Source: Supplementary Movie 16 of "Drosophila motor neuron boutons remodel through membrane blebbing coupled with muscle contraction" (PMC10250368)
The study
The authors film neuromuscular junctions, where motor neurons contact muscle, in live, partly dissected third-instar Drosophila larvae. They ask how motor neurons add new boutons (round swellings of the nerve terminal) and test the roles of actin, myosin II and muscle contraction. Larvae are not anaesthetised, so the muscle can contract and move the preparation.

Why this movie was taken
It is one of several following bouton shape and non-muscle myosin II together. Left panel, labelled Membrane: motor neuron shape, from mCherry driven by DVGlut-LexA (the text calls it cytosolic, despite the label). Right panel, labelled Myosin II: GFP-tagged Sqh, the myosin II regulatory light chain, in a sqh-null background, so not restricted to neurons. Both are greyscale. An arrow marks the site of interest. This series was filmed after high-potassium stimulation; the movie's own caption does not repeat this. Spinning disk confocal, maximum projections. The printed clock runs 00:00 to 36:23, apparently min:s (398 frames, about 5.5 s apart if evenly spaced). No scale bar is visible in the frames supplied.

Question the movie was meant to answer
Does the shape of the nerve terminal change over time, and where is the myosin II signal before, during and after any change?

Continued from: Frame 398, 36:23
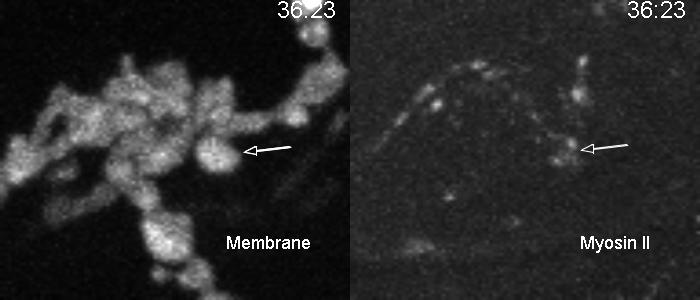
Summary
A larval motor neuron contacts muscle through chains of boutons, and strong stimulation can make it add more. Myosin II could drive this by tensing the cortex and raising internal pressure. Here the neuron made one new bouton. From about 05:19 to 06:08 a dim lobe bulged from the large bouton at the bend of the upper branch. It grew steadily for about ten minutes, with a groove recognizable from about 09:30, and most growth was over by 17:00. It then stayed rounded to 36:23, about half an hour after budding, widening only slightly, unlike classic blebs, which expand within 10 to 30 seconds and retract within minutes (PMC4632591).

From 16:46, neighbouring terminal repeatedly appeared in single steps and faded, which fits refocusing against slow drift. A second process ran underneath. A myosin II cluster in the neighbouring layer slid about five bouton widths from about 11:20 on, and from about 25:00 the upstream terminal was carried two to three bouton widths toward the new bouton while the boutons further along stayed fixed. This movement is real, and most of the budding preceded it.

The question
Largely answered. Terminal shape clearly changes: the bud is absent at 00:00, separate at 21:10 and retained to 36:23. Before budding, a compact myosin II punctum sat at the exact corner where the lobe emerged, and stayed put as membrane advanced past it. During expansion, myosin II rose inside the bud, doubling from 13:45 to 18:20, while a spot in the parent halved and an arc between them brightened and faded. This fits flow of myosin II into the expanding bouton. Afterwards it remained as a patch, later two bars, and never a closed ring. The rise is not focus, since depth jumps left it unchanged and nearby puncta stayed level; the panel-wide brightness step at 27:30 came later. Its neuronal origin is likely from its fit to the bouton's outline but unproven, and its causal role is untested.

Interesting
1. Myosin II enters mainly while the bud is already expanding, and stays when growth slows. It may therefore stabilize the new cortex more than start the bulge, with the corner punctum a candidate for starting it. Fairly sure of the order, not of the roles. Tag Sqh only in neurons, and inhibit neuronal myosin II before or after the bulge appears.

2. The bud gains far more mCherry than the parent loses compared with the next large bouton. Cytoplasm probably flows in from along the branch, not just from the parent. Moderately sure, because projections measure volume poorly. Measure all volumes in z-stacks with a separate membrane marker, and photoactivate mCherry in the parent.

3. The upstream terminal slides with the neighbouring layer while the new bouton stays fixed. Muscle or glia may pull on the terminal unevenly, and weaker strain of this kind could help boutons form. The sliding is sure, its cause and effect are guesses. Image muscle, glia and neuron together in full stacks, with contraction blocked.

